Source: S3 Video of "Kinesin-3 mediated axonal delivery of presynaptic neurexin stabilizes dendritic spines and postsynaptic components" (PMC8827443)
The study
The authors image the GABAergic DD motor neurons of living C. elegans, whose ventral dendrites carry small protrusions (dendritic spines) facing cholinergic motor neurons. They follow pre- and postsynaptic structures through larval development and test the role of neurexin (nrx-1) and its transport.

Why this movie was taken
It is the young wild-type recording, 16 h after hatching, in a set that also includes a young nrx-1 mutant and a wild-type L4 larva. The membrane marker myrGFP, driven by the flp-13 promoter, labels DD neurons; a related figure legend names mCherry instead, so the marker is slightly unsure. Single panel, grey scale, apparently inverted so that signal is dark. The methods say DD1 dendrites were filmed, in worms paralysed with muscimol in hydrogel. A confocal z-stack was taken every 5 min; the printed clock runs from 0 to 130 min over 27 frames. Playback 3 frames per second. No scale bar is seen or stated.

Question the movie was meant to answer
What, if anything, happens to the shape, length and number of protrusions on the dendrite over about two hours at this age?

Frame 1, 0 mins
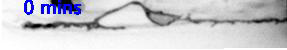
This is a wild-type DD neuron, by the methods DD1, a GABAergic motor neuron whose ventral neurite lies along the nerve cord. In mature DD neurons, cholinergic input arriving at ventral dendritic spines drives GABA release from the dorsal axon, relaxing dorsal muscle. DD neurons earn this layout by remodelling: in newly hatched larvae the ventral process is presynaptic, and around the first moult it becomes dendritic. Old dorsal receptor clusters are cleared only by about 22 h (PMC10657367), so at 16 h this neuron is probably mid-switch and its postsynaptic protrusions immature.

The membrane marker outlines the cell body as a rim around a paler interior. On one side a smooth process arches away, probably skirting unlabelled neighbours, and joins the cord, where it splits into a long bumpy arm and a thin branch running back beneath the arch. A much fainter process continues past the branch, below the soma. In older animals spines are counted on the cord stretch anterior to the DD1 soma (PMC13770248), and the study's L4 recording shows the same split with spines on both arms, so these two arms are the likely dendrite. The neurite leaving the other side of the soma, probably the posterior process, carries an upright spur near the soma, a thin downward spur and smaller bumps. The membrane label cannot show whether any of them faces a presynaptic partner.

Muscimol activates GABA receptors to keep the worm still. Imaging every 5 min will test whether protrusions persist, change length, or come and go.

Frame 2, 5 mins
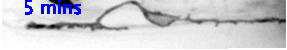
The DD neuron keeps its main protrusions over these five minutes. On the dendrite, the short, broad bump beside the arch foot and the fine branch beneath the arch both persist, with no clear gain in branch length. On the posterior neurite, the upright spur close to the soma and the downward spur farther along are still there. The downward spur, slanted toward the soma at 0 minutes, now stands more upright; it could be swinging on its base or simply seen from a slightly different angle.

The dendrite, its branch and the posterior neurite all slide the same way along the body axis, while the soma shifts slightly the other way. The dendrite therefore nears the soma as the posterior neurite moves off. That shared displacement fits slight body movement shifting the cord past the soma better than growth at individual tips, since muscimol reduces movement but need not abolish it.

Actin-based filopodia in other neurons can extend and retract within minutes, so the larger protrusions here survive at least one interval on that timescale. Brief excursions between z-stacks would be missed, and one interval cannot show whether synaptic contact stabilises these structures.

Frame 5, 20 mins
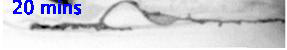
The DD neuron holds its protrusions in place for another 15 minutes, so the larger ones have now lasted at least 20. The upright spur beside the soma and the downward spur farther along the posterior neurite can be followed through every time point, and so can the broad bump beside the arch foot. The branch beneath the arch gains no clear length: its tip and base move together.

The downward spur stays upright and looks slightly blunter by 15 and 20 minutes. That could be actin rearranging in its head, but it is near the resolution limit and may be a change of tilt or focus.

The dendrite keeps creeping toward the soma, mostly before 10 minutes, so the arch becomes narrower and rounder. The posterior neurite creeps the same way, away from a nearly still soma. Because both sides share one direction, the cord is sliding as a unit past the soma, probably through a small postural change, rather than growing. Persistence suggests these protrusions are more stable than exploratory filopodia, but does not show synaptic anchoring.

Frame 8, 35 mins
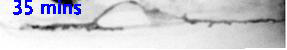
The DD neuron keeps its recognisable protrusions while the cord neurites on both sides of the soma slide together in the same direction. The neurites barely move up to 25 minutes, then shift progressively faster through 30 and 35. The dendrite now moves away from the soma and the posterior neurite toward it, reversing the earlier creep, so a steady one-way relaxation does not fit. The arch tilts and stretches at its far foot while the soma stays nearly in place. Residual body bending or muscle movement under muscimol probably shears the cord past the soma.

The branch beneath the arch travels with its base without clear growth, and the broad bump beside that base also persists. The upright and downward spurs on the posterior neurite survive for at least 35 minutes. They come closer together and the downward spur slants toward the soma, probably through local compression or tilt. The soma's lower rim fades, more likely from leaving the imaged depth than from membrane loss, so small changes in spur length remain uncertain.

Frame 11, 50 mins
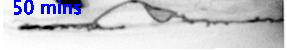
The DD neuron keeps its main protrusions to 50 minutes, while the shear of the cord nearly stops. The downward spur on the posterior neurite is present at every time point. It slants through 45 minutes, then looks shorter and more upright at 50. That could be retraction, but the view changes at the same step.

The soma and the outer end of the dendrite fade gradually to 45 minutes, then return abruptly and strongly at 50, with the soma's complete rim restored. This fits a depth change, probably corrected by refocusing, rather than membrane loss and regrowth. The restored soma sits farther from the cord line than before, and its link to the posterior neurite now steps down steeply instead of running level, so the animal has probably rolled slightly. The upright spur beside the soma is now a stub at the bend of that step, which the new angle could explain.

An upright bump farther out on the posterior neurite becomes distinct at 50 minutes; it may be a new protrusion or one just brought into view. The branch beneath the arch changes little.

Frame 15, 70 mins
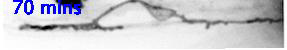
The DD neuron now lies almost still along the cord, so individual protrusions can be judged with less concern about shear. The downward spur on the posterior neurite, short at 50 minutes, is longer by 55, and by 60 to 70 it reaches roughly half as far again from the shaft. The shortening at 50 was therefore not lasting retraction. The spur may have re-extended through actin turnover, or simply tilted back into view. Its lengthening while the soma's lower rim fades argues against uniform focus loss, but does not exclude a tilt.

A small knob opposite this spur, on the upper side of the shaft, is distinct at 60 and 65 minutes and gone by 70, while the smaller bump just beyond the spur merges into the shaft and the distal upright bump becomes less distinct. These could be short-lived protrusions withdrawing, but all weaken as the soma rim blurs, so the distal bump at 50 still cannot be called new growth.

The branch beneath the arch gains no length. The most prominent spur has now lasted 70 minutes, with varying visible length.

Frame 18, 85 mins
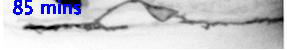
The DD neuron reshapes its most prominent spur without losing it. At 70 minutes the downward spur is a simple peg; by 75 a short side projection points from it toward the soma, and this is still there at 80 and 85. Because the hooked form remains while the soma rim fades and then returns, focus loss alone does not explain it. Local actin growth at the spur is a plausible cause, and older DD spines labelled for actin have been filmed putting out such side branches (PMC6802951), though rotation of an already bent spur remains possible. The spur has now persisted for 85 minutes.

The branch beneath the arch, slightly short at 65 and 70 minutes, returns to about its earlier length by 75 and 80. This is within its previous variation, so it is not evidence of growth.

The soma's sharp rim at 85 again fits refocusing. A thin oblique spur appears under the outer part of the dendrite at that same step, so it cannot yet be called new growth.

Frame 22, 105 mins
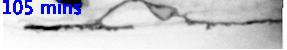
The DD neuron loses the side projection on its most prominent spur but keeps the spur. The hook visible at 85 minutes has gone by 90, leaving a peg that persists to 105 with small changes in slant. Because the soma rim stays sharp across that step, general focus loss is a poor explanation. Retraction of a short actin-supported extension is plausible, although the spur could have rotated. Its stalk has now lasted 105 minutes, suggesting a more stable base with a changeable tip.

The upright spur beside the soma persists. Just past the bend there, a downward bump becomes distinct at 90, lasts to 100 and weakens by 105, so it may be a short-lived protrusion. On the dendrite, the thin oblique spur weakens steadily despite a clear soma, so it may be withdrawing or leaving focus locally.

The branch beneath the arch barely changes until 100 minutes, then its dark tip advances by 105 well beyond the small shift of its base, lengthening it by roughly a sixth. The soma and posterior neurite move only slightly, so shear is a poor explanation and growth is likely, but one time point cannot confirm it.

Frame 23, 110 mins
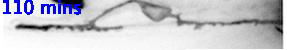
The whole DD neuron moves along the body axis in this interval. The dendrite, its branch, the arch foot and the posterior neurite shift by nearly the same amount, and the soma goes the same way about two-thirds as far. Most of this is probably movement of the whole worm or of the stage, with some of the earlier shear of cord past soma added. The soma also looks fuller and rounder, with a darker interior, suggesting that the animal rolled slightly or the imaged depth changed, rather than that the cell swelled.

The branch tip moves about as far as its base, so the extension seen at 105 minutes is mostly kept but does not continue.

The upright spur beside the soma stands out more clearly, while the most prominent downward spur splays into two short prongs, the longer one slanting toward the soma. Since the soma's view changed at the same step, tilt could explain both. The downward spur has now persisted for 110 minutes, even as its visible shape varies.

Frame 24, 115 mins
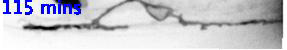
The DD neuron slides back along the body axis, reversing the movement of the previous interval, and not as one unit. The dendrite, the posterior neurite and the downward spur return at least twice as far as the soma, so the cord is again shearing past it, probably through residual body bending. The soma becomes paler inside and more angular again, which supports a passing roll or depth change at 110 minutes rather than swelling.

The prominent downward spur regains a definite stalk, but its end now carries a short foot pointing away from the soma, opposite to the hook of 75 to 85 minutes. Its tip may have been remodelled, or a two-pronged spur may have turned. It has now persisted for 115 minutes, as has the upright spur beside the soma. Near the outer end of the dendrite, a low swelling sharpens into a small pointed bump, though an existing bump could have turned into profile.

The branch tip returns less far than its base, so the branch is back near its earlier length. The extension at 105 minutes was either withdrawn or partly a change of view.

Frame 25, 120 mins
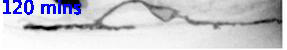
The DD neuron is being pulled unevenly along the body axis while the branch of its dendrite lengthens. The posterior neurite with the downward spur travels about twice as far as the soma, the arch foot only about half as far, and the outer dendrite hardly at all. The neuron is therefore stretched on both sides of the soma, most visibly in the short link to the posterior neurite, which lengthens and thins. Residual body bending is a likely cause.

The branch beneath the arch extends well beyond the movement of its base, becoming about a fifth longer than at 115 minutes. The stretch could contribute, but at 35 to 50 minutes the arch was spread at least as wide and the branch was no longer than usual, so tip growth is plausible.

The upright spur beside the soma, still distinct at 115 minutes, is reduced to a low shoulder at the bend of the stretched link. It may be retracting, but straightening or tilt of the membrane could hide it. The downward spur stays broad and carries a thin tail pointing away from the soma; it has now been seen for 120 minutes.

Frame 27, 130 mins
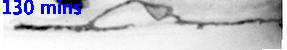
The dendrite's branch beneath the arch keeps lengthening. At 125 minutes its tip advances while its base shifts the opposite way, and the branch is now about a third longer than at the start. By 130 the cord strain has reversed, yet the branch keeps this length and ends in a thin, upturned extension. Stretch therefore cannot be the whole cause, and the faint process farther along does not brighten, so actin-driven outgrowth is the most likely reading, though some straightening could contribute.

The soma and posterior neurite barely move to 125 minutes, then both shift toward the dendrite by 130, the downward spur moving at least twice as far as the soma. The stretched link beside the soma shortens and thickens as tension eases. No clear upright spur returns at its bend, so retraction remains possible, but the bend itself is now reshaped.

The downward spur ends broad and two-lobed, after a second lobe has been visible in some form since 110 minutes. This single wild-type neuron thus shows a long-lived protrusion of changeable shape and a growing dendritic branch; the membrane label cannot show whether synaptic contact stabilises either.

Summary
DD motor neurons receive cholinergic input on ventral dendrites and, once mature, release GABA dorsally to relax muscle. In wild type, old dorsal receptor clusters are cleared by about 22 h after hatching (PMC10657367), so at 16 h this neuron is probably mid-switch and its protrusions young. Its likely dendrite is the bumpy cord arm beyond the arch, plus the branch beneath it; the most prominent spur sits on the other, probably posterior, neurite.

Over 130 minutes the neuron kept that downward spur. It looked short at 50 minutes, longer by 60, hooked toward the soma from 75 to 85, and was a simple peg again from 90. At 110 it splayed into two prongs, and it stayed broad or two-lobed to the end. The upright spur beside the soma lasted to 115 minutes, then flattened by 120 as the neighbouring link was stretched. Smaller bumps came and went. The dendrite's branch held its length to 100 minutes, extended at 105, fell back by 115, then grew from 120 and ended about a third longer, with a thin, upturned extension.

The cord also sheared past the soma in both directions, mainly at 0–10, 25–35 and 105–130 minutes, probably through residual body bending. Focus drifted repeatedly, and the animal probably rolled slightly by 50 minutes.

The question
The movie answers this partly. Shape changes most clearly: the downward spur is a peg at 20 minutes, hooked at 85 and two-lobed at 130. Its apparent length rises and falls without a lasting trend. The branch beneath the arch does lengthen, by about a third, almost all after 100 minutes, and keeps that length when the cord strain reverses. It is an arm of the dendrite rather than a spine. Number is less certain. The upright spur is lost from view, and a few small bumps appear for 5 to 15 minutes, but tilt, strain and focus could hide or reveal them. No wholly new persistent protrusion is established. On the bumpy dendrite itself, individual protrusions are too crowded to count reliably. One neuron cannot show what is typical, or what nrx-1 does.

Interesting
1. The main spur keeps its stalk while its tip changes. A stable base with a labile, actin-rich tip could let a young protrusion sample partners without losing its site. In L4 animals, actin-labelled DD spines can put out a side branch while most spines stay put (PMC6802951). Moderate confidence in the shape change, low in the cause, and the spur lies outside the stretch where DD1 spines are usually counted. Test with faster two-colour imaging of membrane and actin, plus acetylcholine receptor and presynaptic markers.

2. The dendrite's branch extends late, after a false start at 105 minutes, toward a faint process running below the soma. In the study's L4 recording the corresponding arm carries spines, so this may be the dendrite still lengthening as it remodels. In the young nrx-1 recording a similar branch keeps its length for 120 minutes, but one animal of each cannot link the difference to neurexin. Fairly high confidence in net lengthening, low in its meaning. Test by following this tip in many animals of both genotypes, with single-cell labelling.

3. The upright spur flattens as the link beside the soma stretches, and does not clearly return when tension eases. Strain might unfold or destabilise weakly anchored protrusions. Low confidence, because tilt could mimic loss. Test by imposing controlled bends and comparing spur survival, with actin and adhesion labels and three-dimensional tracing.

